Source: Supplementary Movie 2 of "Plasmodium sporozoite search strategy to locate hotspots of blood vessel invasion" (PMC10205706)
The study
The authors film Plasmodium berghei sporozoites, the malaria stage deposited in skin by mosquitoes, in the ear dermis of living anaesthetised mice. They ask how the parasites move through the tissue and how they reach the bloodstream.

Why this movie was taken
It belongs to the part that examines sporozoite behaviour in relation to vessels and the cells on their walls. Sporozoites were microinjected into the skin and imaged at once by spinning-disk confocal microscopy. GFP-expressing sporozoites and endothelial cells are both green (the endothelial GFP presumably from flk1-GFP mice). Antibody-labelled CD31, used to mark blood vessels, is magenta; CD146 is white. A pericyte body is recognised as white, negative for GFP and CD31. Single panel. The printed clock runs from 00:00 to 15:06, read as min:s, about 4 s per frame. The methods describe projections of 30 µm deep stacks, though not specifically for this movie. Scale bar 10 µm.

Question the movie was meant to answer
What do sporozoites do near a skin blood vessel over time, and where along the vessel do they do it?

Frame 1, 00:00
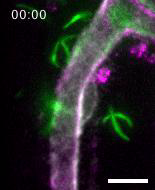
A dermal microvessel runs through the tissue and forks at one end, with malaria sporozoites lying in the dermis on both sides of it. ("Upstream" here means toward the fork; blood flow itself is not visible.) Endothelial cells form its tube, about 7 µm across and so roughly capillary calibre, and carry CD31 with patchy GFP. CD146 is found on endothelium and on pericytes, the contractile support cells that share its basement membrane. One pericyte body bulges from the wall as a CD146-outlined oval about 9 µm long, lacking clear GFP and CD31.

Sporozoites are known to glide at about 1–3 µm/s (PMC4594146), using an actin-myosin motor that drives surface adhesins such as TRAP rearward; their curved bodies tend to circle. They must cross the vessel wall to reach blood and then the liver, and this experiment asks whether they favour particular places along it.

Now, several slender, curved GFP-positive parasites lie outside the vessel: some close to the wall opposite the pericyte, mostly toward the fork, and crossed ones a few micrometres beyond the pericyte body. None is clearly inside the lumen. The bright GFP patch on the opposite wall could be an endothelial cell body or an out-of-focus parasite. CD31-bright clumps outside the wall are perhaps antibody-laden phagocytes. A single frame cannot show motility.

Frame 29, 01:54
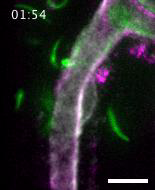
Some sporozoites are now clearly motile, and one crosses the vessel, touches the pericyte and goes straight on into the dermis. It meets the opposite wall from the dermis at 00:08, by 00:20 lies obliquely across the vessel, bent over the wall at the pericyte's edge, and by 00:36 lies lengthwise on the pericyte body. At 00:45–00:49 it leaves past the pericyte's far end, heading through the dermis. This path suggests gliding on the outer surface, although a projection cannot exclude deeper positions. The pericyte keeps its outline, so this looks like contact rather than damage or entry. Near the fork, another parasite reaches the opposite wall by 00:16 and is gone at 00:20; entry and a change of depth would look alike.

Upstream on the opposite wall, another parasite contracts into a compact GFP spot that holds from 00:36 to 01:54. It is probably standing end-on at the wall, perhaps probing it, but nothing shows crossing. Two curved parasites in the dermis barely move while neighbours come and go, so motility differs between individuals. The GFP patch on the opposite wall fades, returns and fades again, favouring a parasite moving through focus over an endothelial cell body.

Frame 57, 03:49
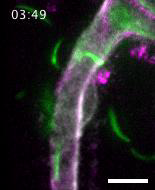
A sporozoite now appears to be winding around the vessel just upstream of the pericyte body, instead of heading off along it. The compact spot on the opposite wall is gone by 02:15, and a similar one, probably the same parasite, sits at the pericyte's shoulder. Its body then extends back across the vessel, spanning it by 03:12, and by 03:29 it arcs across slightly further upstream. This revises my end-on reading: the spots are probably parts of the body running steeply through depth where it wraps the tube's side, compressed by projection.

A rigidly curved, gliding cell would naturally settle around a tube this narrow, which could keep it at the wall while it searches for an exit. The wall stays continuous and nothing shows entry.

Downstream, a second parasite appears lengthwise over the vessel by 03:49, on its surface or inside. Two dermal sporozoites remain nearly stationary, so wall contact accompanies motility here without proving that it causes it.

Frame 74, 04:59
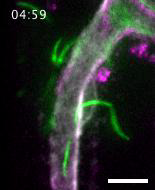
The upstream sporozoite pauses at the vessel wall, then moves off suddenly to the other side. Its arc holds from 03:49 to 04:22, shortens toward the pericyte's shoulder by 04:34, then gives way to a thinner, slightly more downstream line across the tube at 04:47. As the shoulder end fades at 04:51, the line persists, and by 04:55 a parasite emerges at the opposite wall where it ended; by 04:59 it lies against the stationary dermal parasite there. This supports wrapping, probably with the body passing around another face of the vessel and out again, and argues against entry at that stop.

A second sporozoite arrives from the dermis beyond the pericyte at 04:55. By 04:59 it bends across the pericyte body, one end following the endothelial wall and the other still in the dermis, touching the stationary parasite there. The bend may trace the pericyte–endothelium junction, but projection cannot separate that from passage over or under the pericyte, whose outline remains traceable.

Downstream, the lengthwise parasite pivots and shifts only a few micrometres sideways, so it is probably attached to the wall rather than carried by blood. No entry is visible.

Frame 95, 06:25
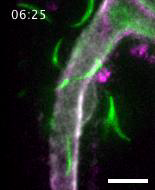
The upstream sporozoite is probably circling the vessel rather than passing along it. From beside the stationary dermal parasite it glides over the wall, arcs across to the opposite side by 05:28, pauses, then draws its rear end over. By 06:08 it is bunched at the wall next to the CD31-bright clump, and by 06:25 it runs from the pericyte's shoulder back across as a thin line. This repeats the sequence that ended at 04:47, suggesting roughly one turn per 100 s, several times slower than typical free gliding. Adhesion to a narrow tube probably turns curved gliding into a loop; the thin middle could instead be a constriction, but no entry is visible.

The pericyte visitor does not stay: it follows the endothelial wall at 05:03, leaves past the pericyte's far end by 05:07 and curves away through the dermis by 05:19, its rear covering about 7 µm in the first 4 s. Its stationary neighbour remains. The pericyte's outline is unchanged.

The downstream parasite slides a few micrometres one way and back, supporting adhesion to the wall.

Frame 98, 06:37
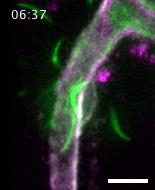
Two or more sporozoites are now converging on the vessel wall beside the pericyte body. A mobile parasite that overlapped the stationary dermal neighbour glides around the outside of the pericyte, turns over its shoulder by 06:33, and by 06:37 lies mostly on the vessel, sharply bent at that shoulder. It covers about 5–7 µm per 4 s, typical gliding speed, so arriving at the wall does not itself slow it. The flexible body probably conforms to the groove between pericyte and endothelium, but a bend at a crossing site would look similar, and entry cannot be shown in projection.

The parasite lying across the tube turns downstream, while a segment at the opposite wall stays until 06:33. The thin line at 06:25 may therefore have joined two parasites, which weakens my one-parasite circling estimate.

The downstream parasite meanwhile slides about 6 µm toward the pericyte. Opposite movements in one vessel segment point to active gliding, not transport by blood. The pericyte outline remains intact.

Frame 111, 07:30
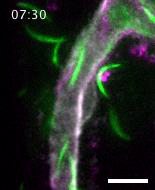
The sporozoites gathered beside the pericyte body now split up, one back into the dermis and two along the vessel in opposite directions. The glider that had bent over the shoulder leaves first: by 06:41 it runs off the wall past the pericyte's far end at about 2 µm/s. The two others lie closely side by side over the tube at 06:45–06:54, then separate; by 07:30 one is upstream of the pericyte, the other downstream, and a third has advanced along the wall toward them from farther downstream. Opposed travel again argues for active gliding and against transport by flow. None visibly crosses into the lumen, and the GFP signal of the pair persists until they part, so this stop at the pericyte did not lead to detectable entry.

The wall-associated parasites cover only about 0.2–0.5 µm/s. The departed glider is faster: after looping through the dermis it probably is the one that sweeps past the CD31-bright clump, down the pericyte's outer edge, away, and back to hug the clump by 07:30, a loop of roughly 36 s at over 1 µm/s. Stronger adhesion or confinement at the wall probably slows those that stay, while a passing visitor keeps its speed. The lengthwise tracks also show that wrapping is only one mode of movement here.

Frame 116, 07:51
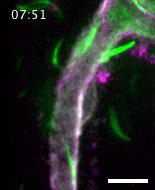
A dermal sporozoite goes round another loop and returns to the vessel wall just upstream of the CD31-bright clump. It leaves the clump past the pericyte, crosses the dermis, fades near the second clump, then probably reappears at 07:43 at the inner wall of the fork. By 07:51 its front overlaps the endothelium. About 21 s and over 1 µm/s again fit curved gliding, which would bring the parasite back to sample the vessel repeatedly. The gap leaves identity uncertain, and overlap is not entry.

On the vessel, the upstream sporozoite slides about 7 µm farther from the pericyte, then nearly stops from 07:43, so slow wall gliding is also intermittent. Downstream, one of two neighbours disappears from its place between 07:35 and 07:39; a faint segment farther down the opposite wall suggests it slid away, though loss into blood cannot be excluded. The other edges toward the pericyte, then holds.

A dermal parasite also departs from its stationary neighbour, which still does not follow.

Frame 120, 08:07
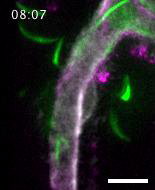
Three motile sporozoites behave differently at the wall, and the dermal visitor shows that contact need not commit a parasite to staying. It meets the endothelium beside the CD31-bright clump, folds sharply there at 07:55, has left by 07:59, then curls tightly in the dermis. The wall probably deflected its gliding front; the brief fold looks like a turn, not a crossing constriction.

On the vessel, the upstream parasite ends its pause and reaches the fork, covering about 4–5 µm in the last 4 s. Wall gliding can therefore be as fast as dermal gliding, so my slower-at-the-wall reading reflects pauses as much as adhesion. The downstream parasite advances toward the pericyte, forms a hairpin across the tube a few micrometres short of its body at 08:03, and by 08:07 heads back along the opposite wall. This turn fits a curved cell gliding around the vessel and argues against transport by flow. Nothing shows entry, and the long-stationary dermal parasites remain in place.

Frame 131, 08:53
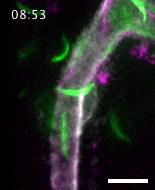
The pericyte's upstream shoulder draws another sporozoite, the same place where earlier parasites bent or paused. At 08:32 a parasite lies across the opposite wall nearer the fork, where none was visible 4 s before; it slides outward off the vessel at 08:36, curves through the dermis past the long-stationary parasite at 08:40 and fades by 08:44. At 08:48 a parasite, possibly the same completing its curve, meets the opposite wall level with the shoulder, and by 08:53 it spans the tube and bends over the wall onto the pericyte's edge. Repeated visits suggest that the pericyte–endothelium junction guides or holds curved gliders, but one new arrival cannot show preference, and entry is not visible.

Downstream, the parasite completes a loop: it glides away along the opposite wall, crosses obliquely by 08:24, bunches at the pericyte-side wall, then returns upstream to lie level with the pericyte by 08:53. This closed circuit of about 45 s strongly supports surface gliding by an adherent cell.

The fork parasite moves slowly, then turns into a branch. The long-stationary dermal parasite near the opposite wall now bends into a tight arc in place, so it is alive but perhaps tethered. The curled dermal visitor leaves the imaged depth by 08:24.

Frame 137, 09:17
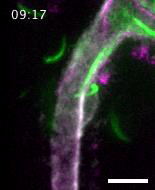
Two sporozoites meeting at the pericyte's upstream shoulder behave very differently: one turns tightly there while the other glides straight past. The parasite spanning the tube draws its body off the vessel onto the shoulder and folds into a hook by 09:09. The hook's lower limb then lengthens, and by 09:17 a thin, faint segment crosses the endothelial wall back over the tube. Its front is probably wrapping under the vessel through the pericyte–endothelium groove. A narrowed front passing through the wall would look similar, so this is the best candidate yet for probing, but entry is not shown.

The downstream parasite glides upstream, overlaps the hooked one from 09:05, and follows the pericyte-side wall beyond the CD31-bright clump. It covers roughly 18 µm in 20 s, fast for a wall-associated parasite, so the shoulder does not stop every glider. The pericyte's outline persists.

The fork parasite slides slowly farther into its branch, and the arced dermal parasite partly uncurls without leaving.

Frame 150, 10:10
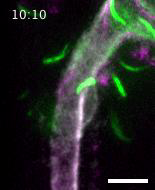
The hooked sporozoite is working a very small patch of vessel at the pericyte's upstream shoulder, and its behaviour now looks more like confined gliding than entry. Its thin segment draws the rest of the body across the endothelial wall and curls over the tube, forming by 09:34 a C only about 4–5 µm across, beside the pericyte. The front then re-crosses to the pericyte side of the wall by 09:38, lies along the pericyte–endothelium junction at 09:42, and emerges over the shoulder again by 09:54: one tight loop around the wall in about 40 s. Its GFP signal falls to about a quarter as it crosses and then partly recovers, as expected if the body dips deeper and returns. Since 10:02 it has stayed at the shoulder as a short, thick band, probably tilted through depth. The groove probably gives an adherent, curved cell grip on two surfaces. Its return argues against a completed crossing into blood, though repeated probing remains possible.

The passing parasite instead follows the wall into the fork by 09:34, without stopping. Two more sporozoites arrive in the dermis from 09:54, one gliding at about 1 µm/s to within a few micrometres of the CD31-bright clump. The pericyte's outline persists.

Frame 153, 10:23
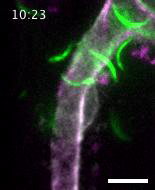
The sporozoite held at the pericyte's upstream shoulder now starts to wrap around the vessel. From 10:15 its leading part thins and reaches across the tube; by 10:23 it touches the opposite wall in a smooth arc about 8 µm long, while its thick rear stays at the shoulder. Adhesion probably anchors the rear in the groove while the front follows the tube's circumference. This revives the wrapping I had set aside at 10:10. The thin front beside a thick rear could also mean a constriction through the wall, but the full-width arc fits surface gliding better, and entry is not shown.

Meanwhile, the dermal parasite beside the CD31-bright clump approaches slowly, meets the endothelium at 10:19, then slides about 5 µm over it in 4 s, bending at the wall without a visible pinch. It probably rides onto the surface. Its neighbour glides along its own curve to the fork's inner wall. At the fork, one sporozoite curves across toward the branch, showing that vessel contact extends beyond the pericyte.

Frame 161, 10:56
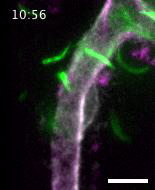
The sporozoite anchored at the pericyte's upstream shoulder now completes its passage across the vessel, and the way it does so favours gliding on the outer surface over entry. From 10:35 its front thickens at the opposite wall while its rear thins and draws away from the shoulder, leaving a short, thick band at that wall by 10:51. The thin part is not fixed at one place, as a crossing constriction should be, so it probably reflects body taper and tilt through depth around the tube. The crossing takes about 30 s at roughly 0.3 µm/s, again much slower than free gliding.

Beside the CD31-bright clump, the second sporozoite barely moves until 10:43, then pulls most of its dermal end onto the vessel without a visible pinch. At the fork, one parasite glides into the branch. In the dermis there, one curls onto the inner wall; later one curves off the other way around the second clump, perhaps a different parasite. The pericyte's outline is unchanged.

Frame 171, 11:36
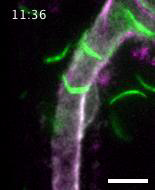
The sporozoite at the opposite wall glides back across the tube to the pericyte's upstream shoulder, closing a circuit of roughly 60 s since it began leaving there. Its front advances at about 0.2–0.4 µm/s, touches the pericyte-side wall by 11:16, then nearly stops while its trailing end thins. One turn around this tube (about 22 µm) at that speed would take about a minute, so this supports circling on the outer surface, although projection cannot exclude a U-turn. The return argues against entry during that crossing; whether the new stop involves probing remains open.

Upstream, the second wrapped sporozoite barely moves until 11:28, then withdraws its pericyte-side end as it shifts toward the opposite wall. In the fork, another turns back into the branch.

Dermal gliders move faster: one probably circles the second clump in about 28 s, while another arrives at 0.7–0.9 µm/s, stopping short of the pericyte by about 3 µm so far. Adhesion to the vessel thus probably slows circling without abolishing it.

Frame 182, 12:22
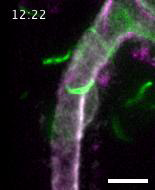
The pericyte body now deflects a sporozoite without holding it, while its upstream shoulder keeps another for most of this interval. The dermal newcomer creeps up to the pericyte's outer edge by 11:45, folds into a C along it by 11:53, and has glided away by 12:05 at about 1 µm/s. Curved gliding against a convex obstacle would explain this tight turn, and the pericyte's outline is unchanged.

The circling parasite stays stretched across the tube, its front at the shoulder, until 12:05. It then advances only 1–3 µm, drawing its trailing limb off the opposite wall as its front slides along the wall toward the CD31-bright clump. Such stop-and-go movement suggests adhesions that grip, then release, although probing remains possible.

Upstream, the second wrapped parasite hooks at the opposite wall by 12:01 and thins. By 12:22 only a small cap and a faint line across the tube remain. It is probably rounding the far, dimmer face, but entry would also remove it from the wall, and projection cannot decide.

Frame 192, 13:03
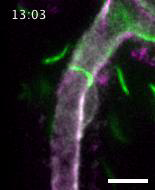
The sporozoite at the pericyte's upstream shoulder starts another crossing, again stop-and-go. It holds until 12:34, then its front runs up the wall, turns back over the tube by 12:50 and reaches the opposite wall at 12:54. Its rear follows to the shoulder at about 0.3 µm/s. The new arc lies roughly 5 µm upstream of the last, so the parasite is probably winding as a shallow helix around the vessel's outer surface, although a hairpin on one face would look similar. Movement of the whole body through the bend argues against a fixed crossing site.

The second wrapped parasite probably left the vessel rather than entering it: its cap and faint line are gone by 12:26, when a parasite already extends into the dermis from the place where that line met the pericyte-side wall. Identity is inferred across one 4 s step. It then barely advances while its wall end withdraws, perhaps tilting out of depth.

Another sporozoite now lies along the branch's inner wall; the pericyte's outline is unchanged.

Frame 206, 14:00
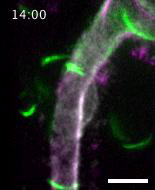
Circling is not confined to the pericyte's neighbourhood: a second sporozoite now wraps the vessel roughly 15 µm downstream of that cell body. It reaches the opposite wall by 13:31, bends over the tube and spans it by 14:00, at about 0.2–0.3 µm/s. This supports tube geometry plus adhesion as the basis of wrapping, with no pericyte cue strictly required, although unseen pericyte processes could lie there.

The first circling parasite slows markedly. Its rear leaves the pericyte's shoulder by 13:23, nearly stalls, then pulls 1–2 µm farther across by 14:00. Its body gathers at the opposite wall into a broad, partly doubled band, probably front and trailing limb overlapping as it rounds the side or folds back. The rear's movement argues against a fixed crossing site, but probing at the front cannot be excluded.

At the fork, the branch parasite advances into the junction by 13:39, then barely moves, so it is probably attached rather than carried by flow. The dermal parasite near the opposite wall changes posture and extends its thin end back to the endothelium. No entry is visible.

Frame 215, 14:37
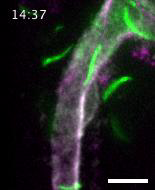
Two sporozoites now separate where I had described one circling the vessel, so the broad, doubled band at 14:00 may have held both, although the second could have arrived unseen. By 14:04 a front has crossed back to the pericyte's upstream shoulder, at 14:08 it turns up along the wall, and by 14:12 the band has left the opposite wall. At 14:20 two bodies lie beside the shoulder and the CD31-bright clump. One crosses the tube at roughly 1 µm/s or faster, projecting beyond the opposite wall at 14:29; by 14:33 it curves through the dermis on that side, its rear just clearing the wall, and it fades by 14:37. This parasite therefore detached from the vessel instead of entering it. The other slides about 7 µm downstream past the shoulder by 14:29; by 14:33 a parasite lies upstream again. This may be reversible sliding around one adhesion, like the "patch gliding" known in vitro, but identity is uncertain and entry is not shown.

The downstream wrapped parasite slowly draws its body off the opposite wall toward the pericyte side, supporting continued circling. A dermal glider curves to within about 1–2 µm of the pericyte, whose outline persists, while the fork parasite holds.

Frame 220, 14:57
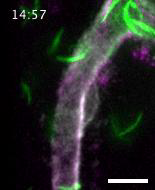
Adhesion to the vessel now looks reversible: a wall-associated sporozoite creeps toward the fork, then suddenly surges. Its front advances at about 0.4–0.5 µm/s until 14:53. By 14:57 probably the same parasite lies along the opposite wall at the fork, its rear some 9 µm farther on, implying about 2 µm/s. Release of rear adhesions would explain this slip. Transport by flow seems less likely, since it remains in view, but identity is inferred.

The long-stationary dermal parasite near the opposite wall finally advances. It holds until 14:45, glides at roughly 0.3 µm/s, and by 14:57 its front overlaps the endothelium in a smooth curve without a visible pinch. Arrest was therefore temporary, although overlap does not show entry.

The dermal glider withdraws from beside the pericyte and curves away at about 1.5 µm/s, so proximity did not capture it. At the fork, another sporozoite joins the one holding there, while the downstream wrapped parasite stays put.

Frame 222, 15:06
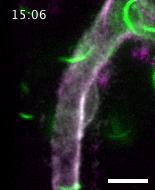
The long-arrested dermal sporozoite now commits slowly to the vessel wall. Its front advances about 2 µm over the endothelium while its rear follows by about 1 µm, keeping a smooth arc at roughly 0.2 µm/s. That matches the speed of earlier wrapping and shows no pinch, so it is probably starting around the outer surface.

At the fork, adhesion again differs between neighbours: one parasite stays curved at the junction as its companion slides into the branch. The one that surged along the opposite wall barely moves until 15:01, then leaves view by 15:06, probably gliding off, though a change of depth or loss into blood cannot be excluded. The downstream wrapped parasite holds.

Over 15 minutes, sporozoites repeatedly met, wrapped, slid along and left this vessel. The pericyte's upstream shoulder was a recurrent turning and pausing site, but wrapping also occurred elsewhere, so one vessel cannot prove preference. No entry was demonstrable, and the pericyte's outline persisted.

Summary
Malaria sporozoites glide by coupling an internal actin-myosin motor to surface adhesins, and their curved, flexible bodies tend to circle. At 00:00 several lie in the dermis on both sides of a capillary-calibre vessel, which has one pericyte body bulging from its wall. Over 15 minutes some reach the vessel, pause, bend around it, slide along it in either direction and often leave. They gather and bend at the pericyte's shoulder on the fork side, called upstream here (06:37). One later hooks there as another glides past (09:17), then makes a tight loop around the wall beside the pericyte (09:17–09:54), and a parasite repeatedly spans the tube beside it (10:23–13:03). Dermal gliders often exceed 1 µm/s, whereas wrapping usually proceeds at 0.2–0.4 µm/s, with stops and occasional surges. Earlier work in mouse skin likewise found slower, more curved tracks at vessels, with curvature matching dermal capillaries (PMC4594146). Adhesion to a narrow tube, combined with body curvature, probably turns gliding into circling on the outer surface. A downstream parasite closes a circuit in about 45 s by 08:53. Opposed movements argue against transport by blood. The pericyte kept its outline.

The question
The movie answers partly. Sporozoites repeatedly contact, wrap, slide along and leave the vessel. The pericyte's upstream shoulder is a recurrent site for turning and pausing (06:37, 08:53–10:10, 10:23–12:22). It is not an obligatory one: parasites glide past it (09:17), others cross the pericyte and run straight back into the dermis (00:49, 05:07, 06:41), its outer edge deflects another without holding it (11:53–12:05), and wrapping or holding occurs downstream (14:00, 15:06), farther upstream (10:23–12:22) and at the fork.

The authors' description of this movie reports two blood vessel invasions in the vicinity of a pericyte. I cannot assign either with confidence, because projection does not separate outer surface, wall and lumen. In the authors' companion movie, the sporozoite they label an invader works at one wall for minutes and then vanishes between two frames. Most stops at this shoulder end differently, with a parasite traceable afterwards (04:55, 06:41, 09:54, 14:33). The segment at the opposite wall lost after 06:33 fits entry better, but a change of depth would look the same. Losses downstream (07:35–07:39) and at the fork (15:06) are also open. One pericyte on one vessel, with uncertain identities, cannot by itself establish preference.

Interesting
First, wall gliding is stop-and-go, with slow circling and sudden surges (14:53–14:57). Rear adhesions may grip and then release; a surge that ends in disappearance could also be the start of entry. I am moderately sure of the rhythm, less sure of the cause. Three-dimensional tracking, with adhesin mutants or adhesion-blocking antibodies, would test it, as would tracking across vessel diameters to separate curvature matching from adhesion.

Second, a sporozoite folds far tighter than its resting arc at the pericyte's shoulder and loops around the wall there (09:17–09:54). The groove may offer grip on two surfaces, or the parasite may be probing. The bend is clear, its meaning a guess. A pericyte receptor, PDGFRβ, binds TRAP of human malaria parasites but not of the rodent parasite P. yoelii (PMC8166973), so that link cannot be assumed for P. berghei. Unprojected stacks with basement-membrane and luminal labels, or curved grooves in vitro, could distinguish these.

Third, long-arrested dermal parasites have different fates. One keeps its GFP, becomes active and moves onto the vessel (14:45–15:06), while another, beyond the pericyte, stays in place and dims to near background. Arrest could be reversible tethering in one and death in the other. Bleaching alone would not spare the first, although depth drift could cause the dimming. Viability dyes and calcium reporters would help.

